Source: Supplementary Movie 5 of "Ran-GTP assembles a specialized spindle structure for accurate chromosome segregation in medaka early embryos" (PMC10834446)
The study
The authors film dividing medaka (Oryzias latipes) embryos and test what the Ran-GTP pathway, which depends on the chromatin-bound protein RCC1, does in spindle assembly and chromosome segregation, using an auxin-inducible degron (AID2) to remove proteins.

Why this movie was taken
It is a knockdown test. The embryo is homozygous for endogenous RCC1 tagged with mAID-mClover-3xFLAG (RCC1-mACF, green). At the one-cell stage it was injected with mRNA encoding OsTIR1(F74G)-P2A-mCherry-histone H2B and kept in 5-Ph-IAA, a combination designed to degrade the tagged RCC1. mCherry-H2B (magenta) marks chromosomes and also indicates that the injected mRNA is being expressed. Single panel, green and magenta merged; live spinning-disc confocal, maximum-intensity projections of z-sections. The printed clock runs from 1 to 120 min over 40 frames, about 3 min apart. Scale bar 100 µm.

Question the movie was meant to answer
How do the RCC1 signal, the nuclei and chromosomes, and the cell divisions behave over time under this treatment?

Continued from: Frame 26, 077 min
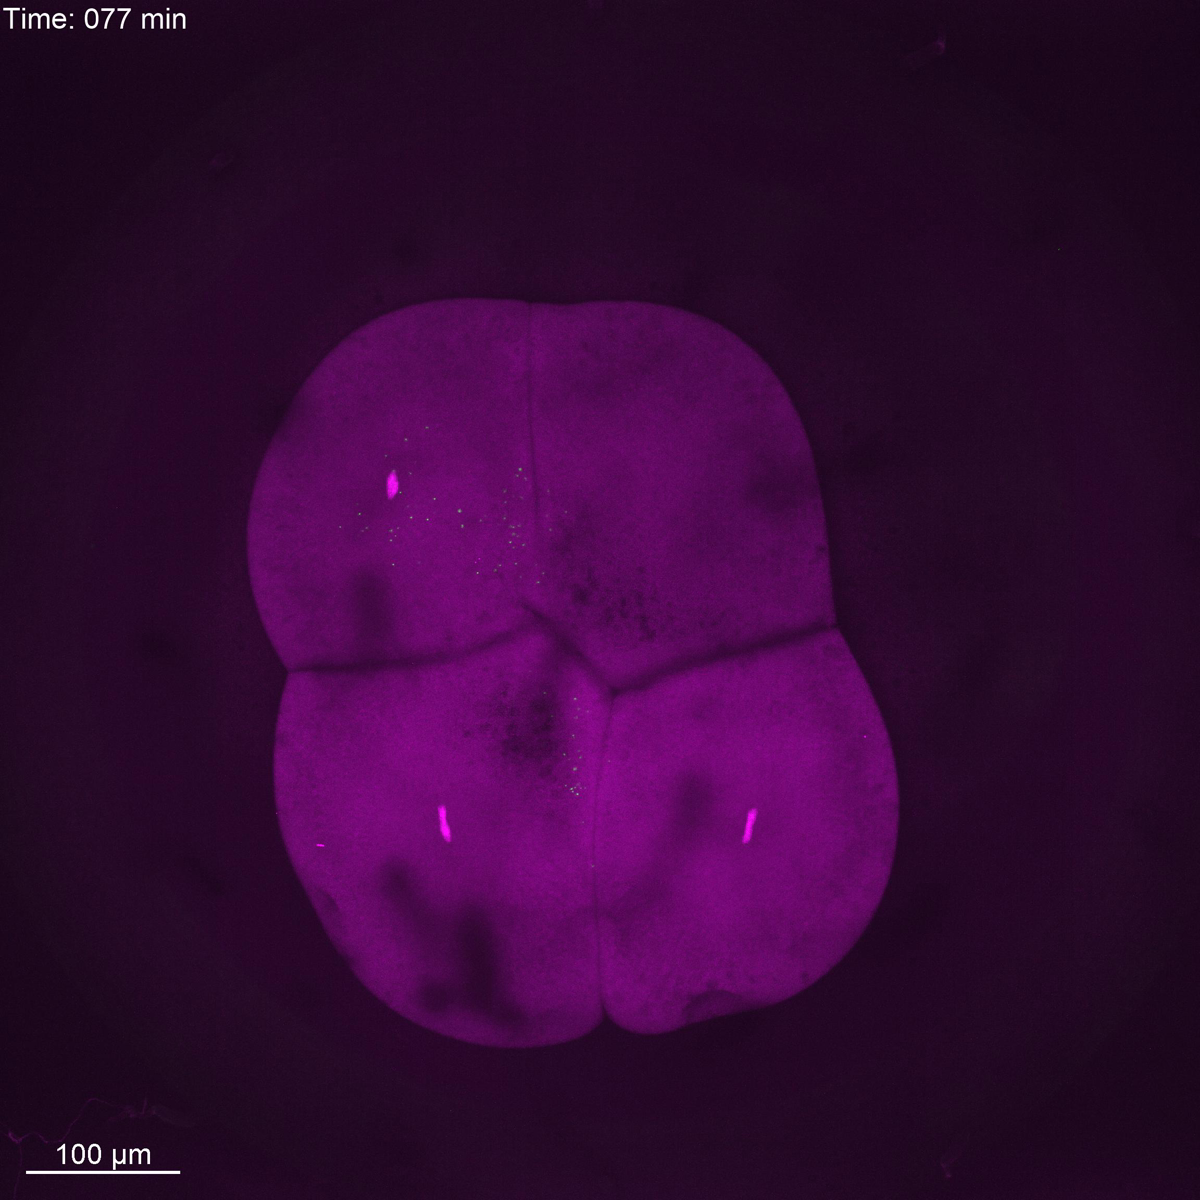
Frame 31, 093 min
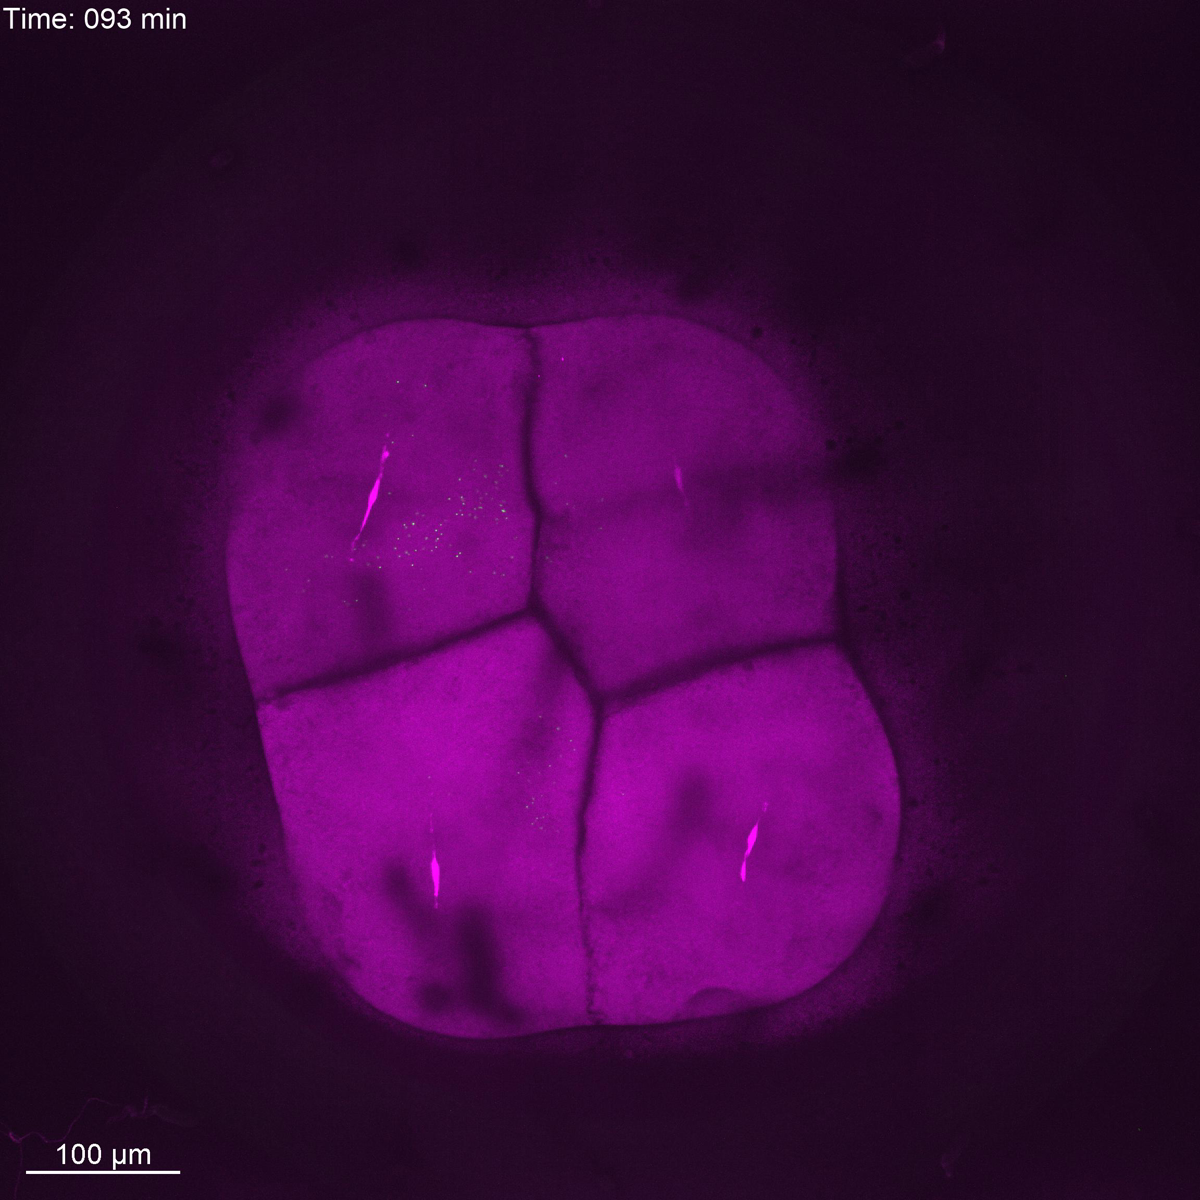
The embryo enters its third mitosis on time but fails to separate its chromosomes cleanly, the first division here to start without detectable RCC1-mACF. The stretched chromatin shortens from 80 min into compact bodies about 12 to 16 µm long at 83 to 87 min, without an obvious plate across the third division axis. From 90 min it is drawn out again, and by 93 min three cells hold H2B-positive threads about 50 to 80 µm long, thickest in the middle.

Anaphase was due near 90 min, about 37 min after the last. Asters or a defective spindle are therefore probably pulling both ends of chromatin that cannot part. In the study's RanT27N embryo, similar compact chromatin sits between two microtubule asters and is then drawn into threads, which supports this reading. Poor import may have left DNA underreplicated, undercondensed or entangled; faulty spindle attachment is another possibility.

The shortening makes the 77 min bars less likely to be metaphase plates and favours chromatin stretched before mitosis. The fourth cell also contains chromatin, faint from 83 min and stretching by 93 min. Cell borders fade and then sharpen again, so the cortical cycle continues despite failed segregation.

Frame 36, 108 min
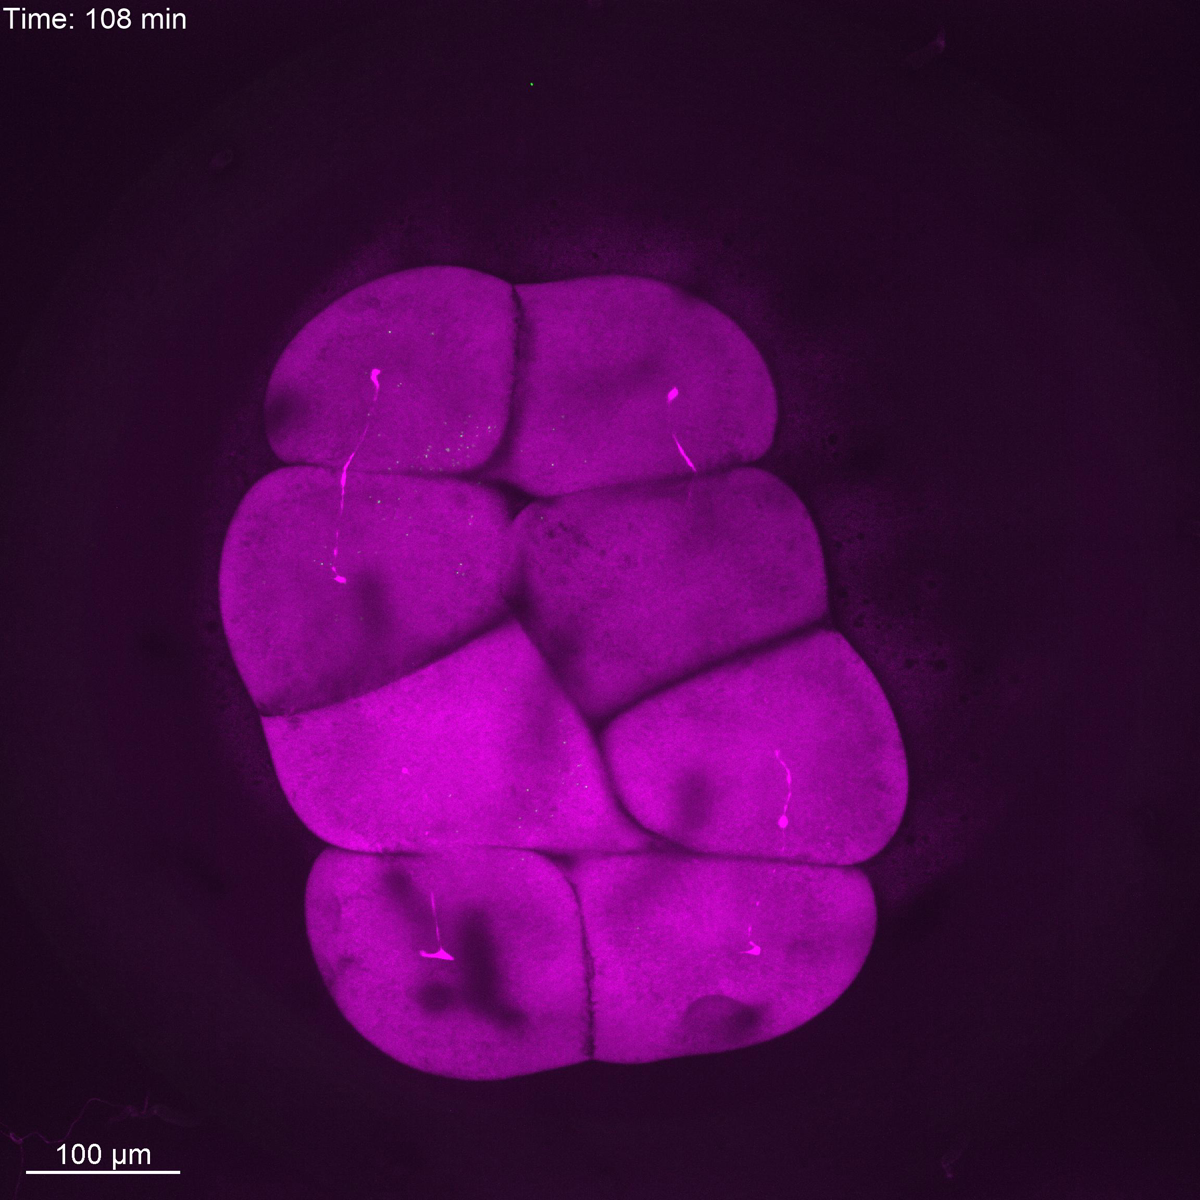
The embryo cleaves from four cells to eight on schedule, although its chromosomes have not segregated properly. By 96 min new furrows cut across the H2B-positive threads, so the asters probably still position cleavage and no visible checkpoint stops it; zebrafish and frog cleavage cycles likewise run on without spindle microtubules (PMC7290841). In one cell, chromatin spans about 130 µm through the furrow and joins both daughters. In the diagonally opposite cell the thread thins at the furrow, leaving unequal pieces whose connection can barely be followed. In a third, the thread at first crosses the furrow by about 30 µm at 96 min, but its inner end then drops from view, perhaps by sinking out of focus, leaving nearly all visible chromatin in the outer daughter. In the fourth, the outer daughter holds almost everything and the inner one only a speck. Partition is thus very unequal, and only partly a true parting.

RCC1-mACF remains undetectable and no round nucleus re-forms. From 99 min the outer ends bend into hooks or a T, one foot reaching about 20 µm across the last division axis. Newly separating centrosomes are probably pulling on this exposed chromatin, as proposed at 77 min, so the centrosome cycle may also be continuing.

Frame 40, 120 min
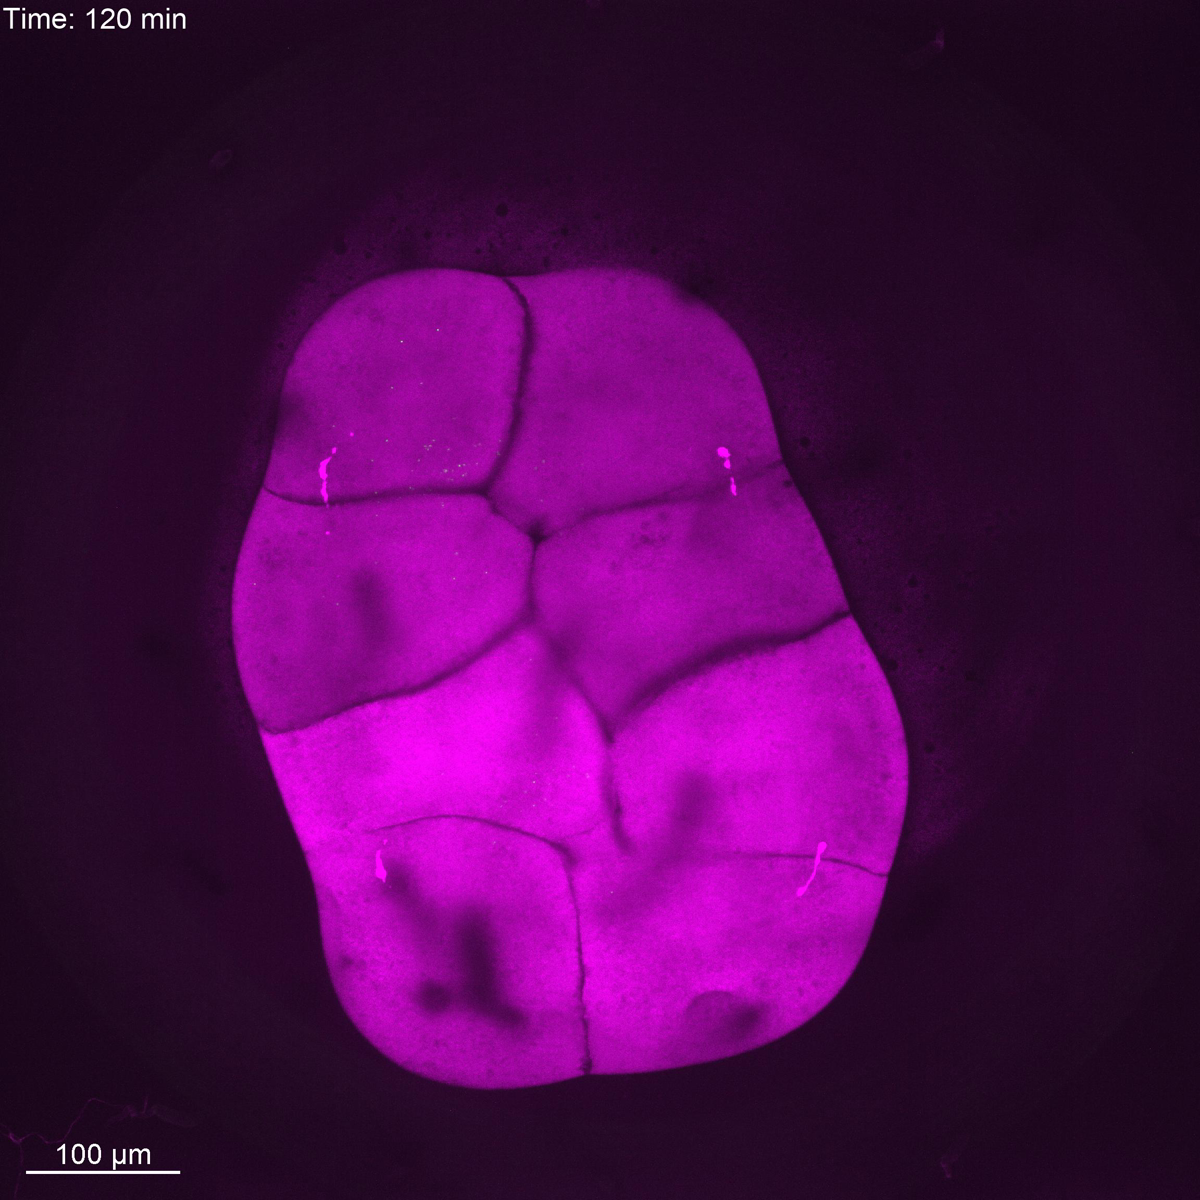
The embryo appears to be entering its fourth mitosis with its chromosomes still trapped at the last cleavage planes. From 111 min the H2B-positive threads retract towards the furrows, and by 117 to 120 min they are compact or beaded bodies, mostly about 20 to 35 µm long, three of them straddling a border. The fourth lies near one outer end of a border. Mitotic condensation, with asters releasing their pull, probably lets tethered chromatin recoil. Similar shortening began near 80 min, so the roughly 37-minute rhythm holds.

In the quadrant where the two pieces could barely be connected, they join into one thread by 114 min and retract together. In the quadrant whose inner end had dropped from view, a thread again crosses the furrow into the inner daughter at 114 min before shortening. In both, daughters therefore probably remained tethered by one chromatin mass.

The cells also flatten and their borders thin as before earlier mitoses, so the cortical cycle runs on with little or no chromatin visible in several cells. RCC1-mACF stays undetectable, linking its loss to failed nuclear rebuilding and segregation, though this movie lacks a control, and it ends before the fourth division.

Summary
RCC1 sits on chromatin and loads Ran with GTP, which in other systems drives nuclear import and spindle assembly. In this embryo, RCC1-mACF first fills one round nucleus (1 min). Its chromatin forms a plate at 13 min and separates by 16 min, and both daughters rebuild RCC1-rich nuclei by 26 to 32 min. mCherry-H2B enters the brighter nucleus from 29 min, and total RCC1 falls by roughly 40% while it is still intact (32 to 41 min), fitting OsTIR1-driven degradation. Some RCC1 remains on the second metaphase plate (47 to 50 min) and on its separating sisters, fading by 59 min. The daughters lack detectable RCC1 by 62 min and never regain large round nuclei. Their compact chromatin stretches by 77 min, shortens at 83 to 87 min, then is drawn into threads by 93 min instead of segregating cleanly. Furrows still make eight cells from 96 min. By 117 to 120 min the chromatin has retracted to the furrows as a fourth mitosis apparently begins.

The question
The movie answers this partly. RCC1 behaviour is clear: the signal is strong at 1 and 32 min, persists on chromosomes at 47 to 59 min, and is undetectable on chromatin from 62 min. Nuclear rebuilding then fails (62 to 77 min): chromatin reaches about 130 to 140 µm², against about 250 µm² after the first division. The first division starting without detectable RCC1 gives stretched, unequally partitioned chromatin (90 to 108 min), whereas the study's embryo with functioning RCC1 (Supplementary Movie 1) rebuilds large nuclei and segregates cleanly. Cleavage nevertheless continues roughly every 37 minutes. Cause is less certain: there is no matched control or rescue here, bleaching may contribute to signal loss, and spindles and envelopes are unlabelled. Similar stretching in the RanT27N embryo (Supplementary Movie 4) supports a Ran pathway defect, but a direct spindle requirement cannot be separated from damage caused by the preceding defective interphase.

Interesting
Chromatin stretches along the expected next spindle axis before mitosis (71 to 77 min), bends into hooks or a T from 99 min, then shortens by 120 min. Some lengthening is normal: nuclei in the embryo with functioning RCC1 also lengthen between two microtubule foci, but stay about twice as wide. Foci likewise flank the rods in the RanT27N embryo, so separating centrosomes probably pull on small or poorly enclosed nuclei. The shape changes are clear, the mechanism fairly likely. Label microtubules and envelope in this embryo, then depolymerise microtubules acutely.

Cleavage appears uncoupled from chromosome segregation: furrows form on time, and several cells with little or no visible chromatin flatten with the others by 120 min. A cytoplasmic oscillator probably continues without effective checkpoint arrest, as in zebrafish and frog cleavage cycles without spindle microtubules (PMC7290841). I am fairly confident of the uncoupling, less of chromatin absence, since one thread end lost from view by 108 min reappears at 114 min. Film longer and deeper with a Cdk1 sensor.

The descendants of one first-division blastomere carry brighter cytoplasmic mCherry at 93 and 120 min, though the halves were similar at 62 min. Injected mRNA may have spread unevenly, so OsTIR1 dose could differ, although chromatin fails in both halves. I am unsure, since depth could contribute. Co-inject a tracer and quantify mRNA by FISH.

